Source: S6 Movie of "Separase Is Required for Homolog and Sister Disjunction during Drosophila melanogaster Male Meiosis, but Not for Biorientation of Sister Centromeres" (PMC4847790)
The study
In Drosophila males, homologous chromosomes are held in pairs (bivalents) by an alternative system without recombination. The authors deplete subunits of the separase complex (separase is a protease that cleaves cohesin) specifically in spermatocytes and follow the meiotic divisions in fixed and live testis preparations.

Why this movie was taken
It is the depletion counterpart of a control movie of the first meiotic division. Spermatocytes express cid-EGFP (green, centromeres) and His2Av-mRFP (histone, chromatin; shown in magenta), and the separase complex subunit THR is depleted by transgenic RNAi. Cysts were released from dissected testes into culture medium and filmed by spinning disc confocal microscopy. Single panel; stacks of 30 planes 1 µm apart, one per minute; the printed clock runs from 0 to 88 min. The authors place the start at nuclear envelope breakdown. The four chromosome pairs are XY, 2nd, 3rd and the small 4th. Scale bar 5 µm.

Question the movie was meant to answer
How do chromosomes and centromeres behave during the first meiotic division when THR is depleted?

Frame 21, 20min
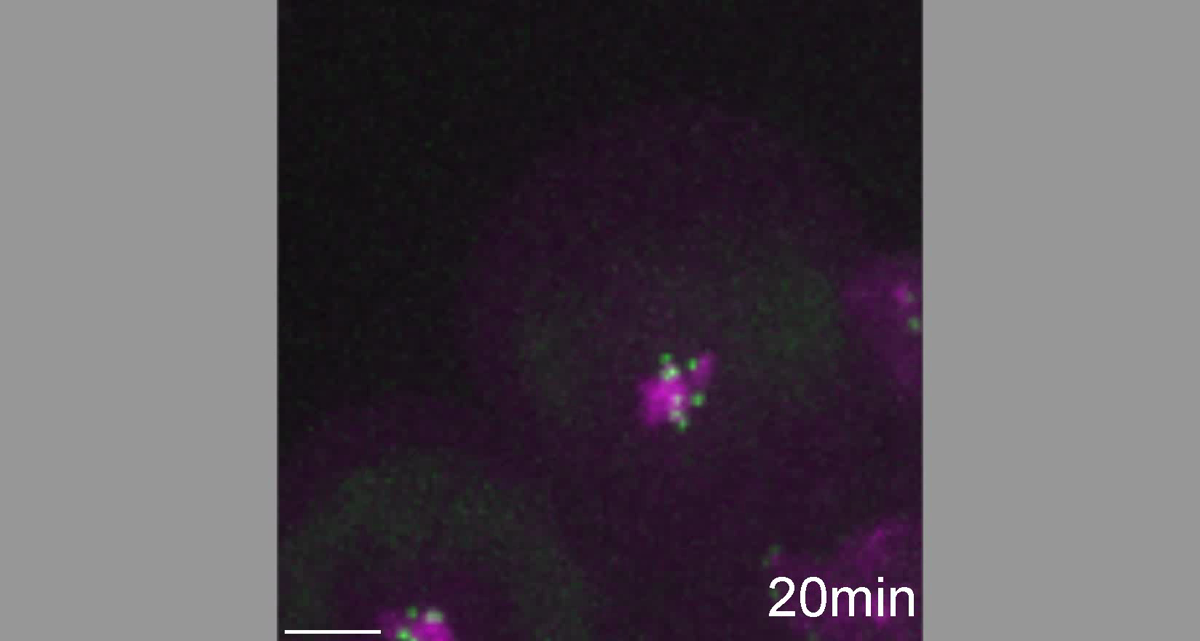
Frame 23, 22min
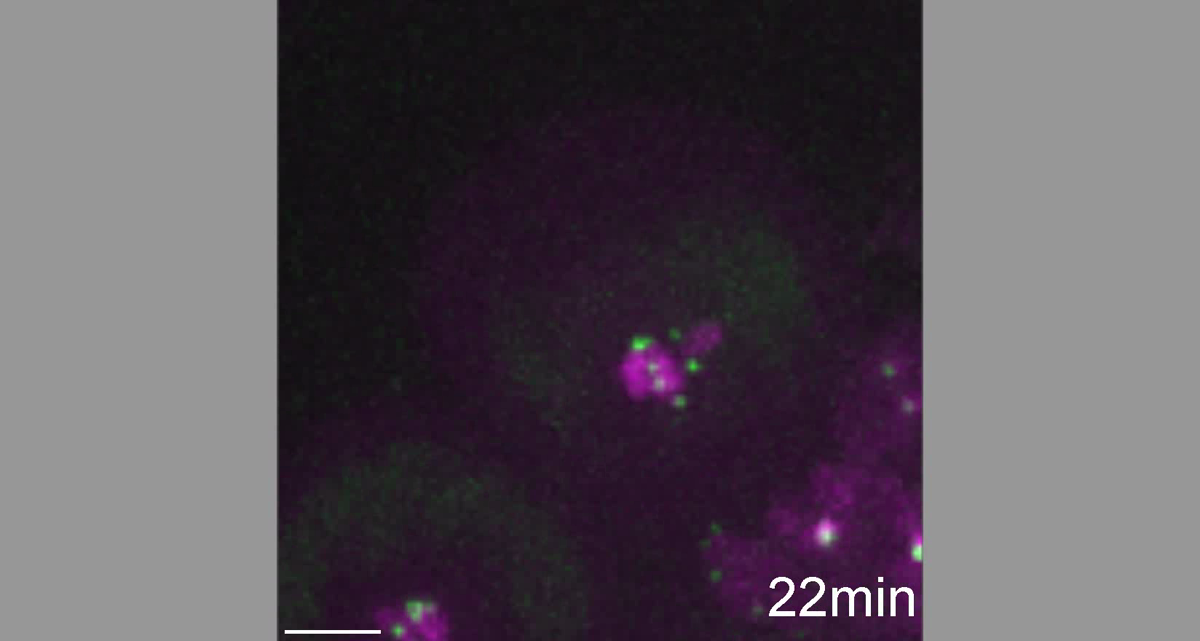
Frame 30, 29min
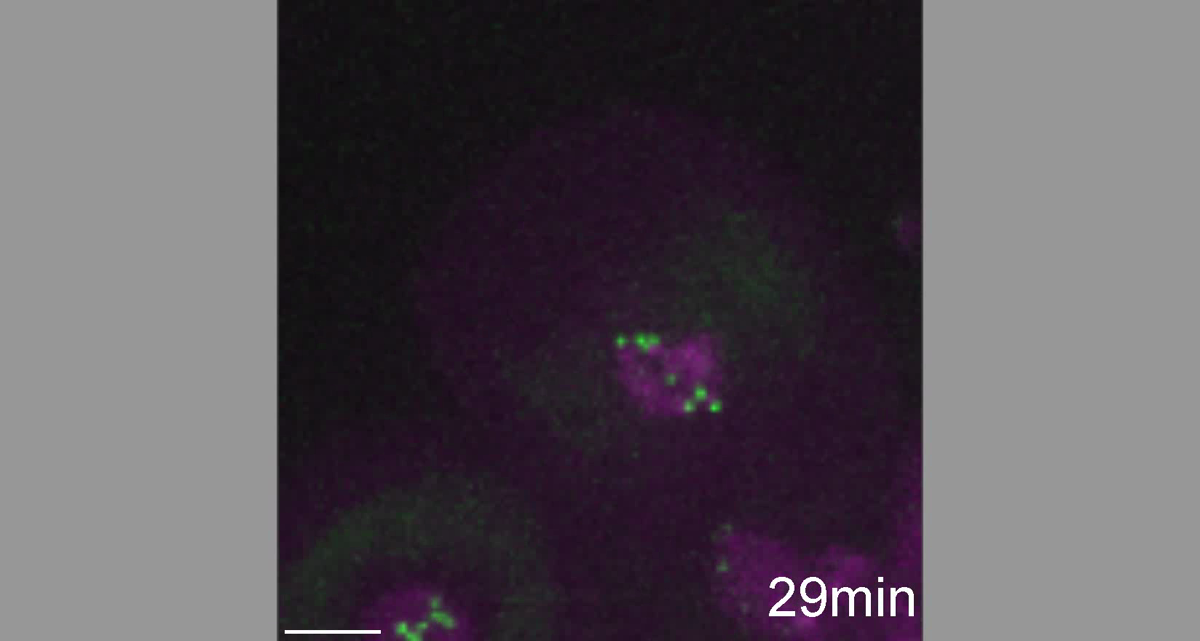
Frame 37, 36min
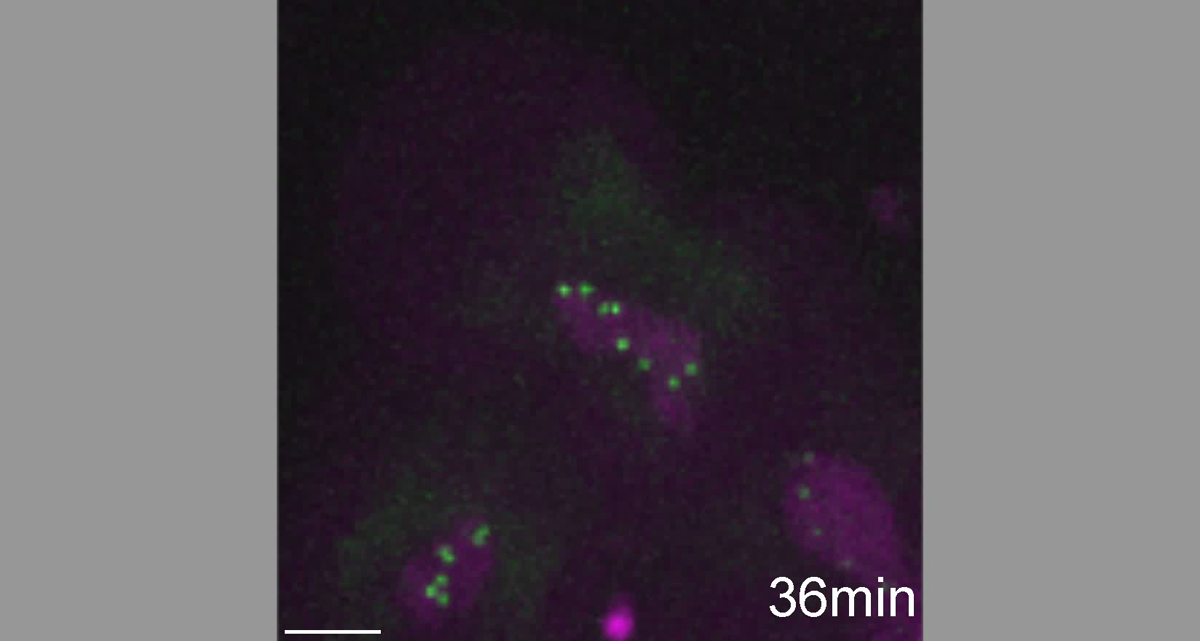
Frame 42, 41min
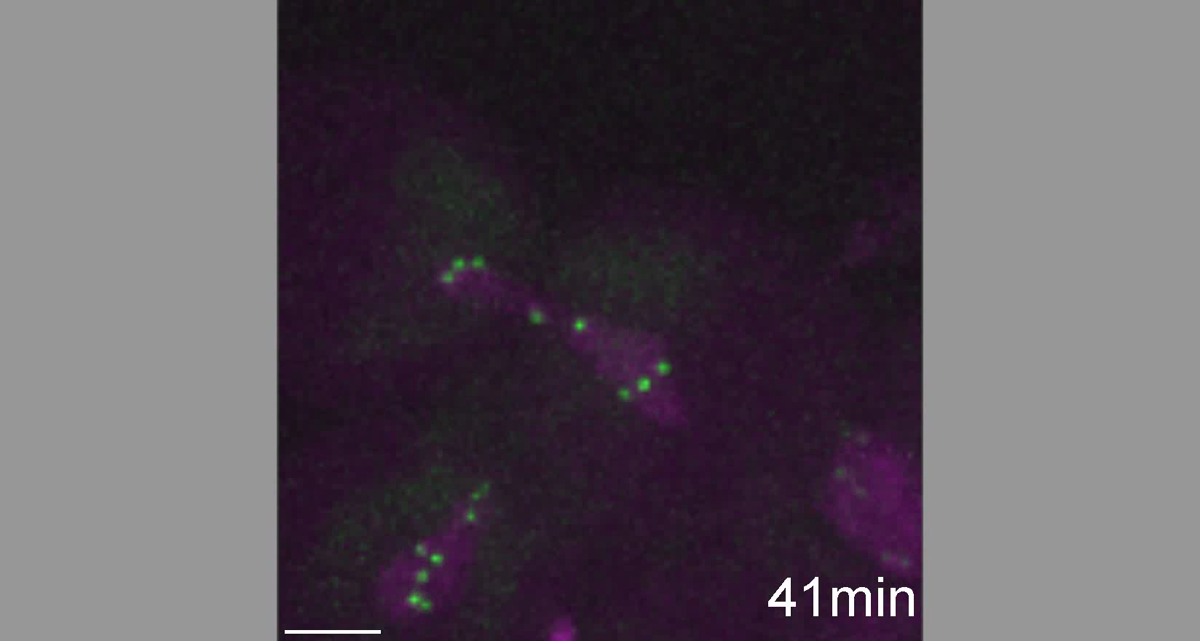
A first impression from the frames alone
Centromeres move to opposite sides in near 4:4 caps, then stall while the chromatin between them stays whole. In the frames, the outermost cid-EGFP span rises from about 3.5 to 6-6.5 µm by 26-29 min and holds there until a furrow appears. His2Av-mRFP chromatin bridges the caps throughout. The notes say the control span goes from about 6 to 16 µm in two minutes. Inference: kinetochore pulling is intact, but a homolog linkage outside the centromeres is not released. This suggests separase is needed even for crossover-free bivalents. A prolonged stretched metaphase is made unlikely by the furrowing that follows.

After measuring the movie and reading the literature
Paired chromosomes stretch apart but cannot let go
In one fly sperm-forming cell lacking the separase partner THR, the centromeres of paired chromosomes were pulled to about 6 µm apart, stopped there while the chromatin between them stayed joined and loosened, and moved further apart only as the cell pinched in two; the source paper already shows and explains this failure.

In fly males, homologs are held together without crossovers and must be released at anaphase I. The reader noticed that, with the separase partner THR depleted, opposed centromere groups reach about 6 µm and stall over unbroken chromatin.

First, the limit: the stall is measured in one of two depleted cells. The second, at the frame edge, drifts from 2.6 to 4.8 µm over ten minutes without a clear plateau.

In the central cell the observation holds. The outermost centromere span is 3.5-3.9 µm before 25 min, 6.0-6.6 µm at 26-27 min, 5.6-6.6 µm until 34 min, and 11.4 µm by 40 min. Chromatin signal between the groups stays at 38-66% of maximum at 27-37 min. One control cell goes from 4.1 to 11.0 µm in two minutes and its mid-zone empties. Chromatin stays joined in both depleted cells.

Three details change. The centromeres were already opposed at metaphase, so this is stretching. A clean 4:4 appears only after furrowing, and the second cell ends 6:2. The furrow is visible from about 31-33 min, within the hold.

Prolonged metaphase is unlikely, since chromatin decondenses and the cell divides. Swelling alone does not explain the first rise in the central cell, because most swelling follows it. Other depleted movies agree on failed separation but have no centromere marker; three control movies separate. Force and the linker are untested in this movie.

The source paper supplies those tests. S7 Fig shows three depleted cells with opposed centromeres over joined chromatin, one resembling this one. MNM persists in 76 depleted cells. Resistant THR lowers telophase I bridges from about 86% to 24%. Loss of mnm or snm abolishes them while loss of solo does not, which points to homolog conjunction rather than sister cohesion. Failure is not total: 30% of 63 depleted telophases had no bridge. The nearest outside paper found that uncleavable UNO gives the same bridging, and that normal bivalents stretch for 1-2 min before release. The stall therefore looks like that normal stretch without release, which is inference.

What remains is a curve for one cell and a slight recoil (6.6 to 5.6 µm) that the second cell and the S4 chromatin length do not repeat. The finding is real, sensibly read and already reported, so interest is low.

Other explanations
1. Prolonged stretched metaphase: against, chromatin decondenses from 25-30 min and a furrow forms. About 2%.
2. Passive swelling of decondensing chromatin as sole cause of the first rise: against, span is 6.0-6.6 µm by 26-27 min when area has grown only from about 8 to 10-11 µm2, and the main swelling (to 19-20) brings no further span. For: in the second cell the slow drift happens in already diffuse chromatin, so swelling is not excluded there. About 5%.
3. Sister cohesin as the tether: no probe here; against, bridges persist in solo thr-RNAi and vanish in mnm or snm thr-RNAi. About 2%.
4. Weak kinetochore or spindle function as contributor: biorientation and initial stretch seen, S2 spindles organised; and thr-RNAi mnm cells segregate to the poles. Full force unmeasured. About 5%.
5. Projection hiding a real separation in z: against, chromatin stays continuous. About 2%.
Rivals can overlap.

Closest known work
PMC4847790 (source, opened in passages and figures): same experiment and conclusion; still frames rather than a span curve.
PMC7529252 (opened, passages): nearest outside paper. Uncleavable UNO in a uno null restores conjunction, then anaphase I separation fails with massive bridging, often cut by cytokinesis; normal bivalents stretch slowly for 1-2 min before rapid separation, with centromere distance quantified in controls. Differs: blocks the substrate, not the protease, and the passages read give no centromere curve for the failed case.
PMC6538143 (opened, passages): MNM/SNM maintain conjunction; no THR depletion.
PMC9767379, PMC7529219 (not opened; search text only): conjunction assembly with separase-mediated release, and commentary.
Left as new: only the curve for one cell.

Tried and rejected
Second-cell tracking: first attempt counted scale-bar corners; repeated with the bar masked, it gave a drift rather than a plateau. First S3 lengths included non-cell objects; redone with a tighter crop. First control spans included clock digits; redone. Two-group split distances varied with the split, so the recoil was re-measured with fixed outer dots. Near-duplicate frames: none at the threshold used. Furrow-timing literature: nothing matching. Not possible here: 3D distances, a separase reporter, force.

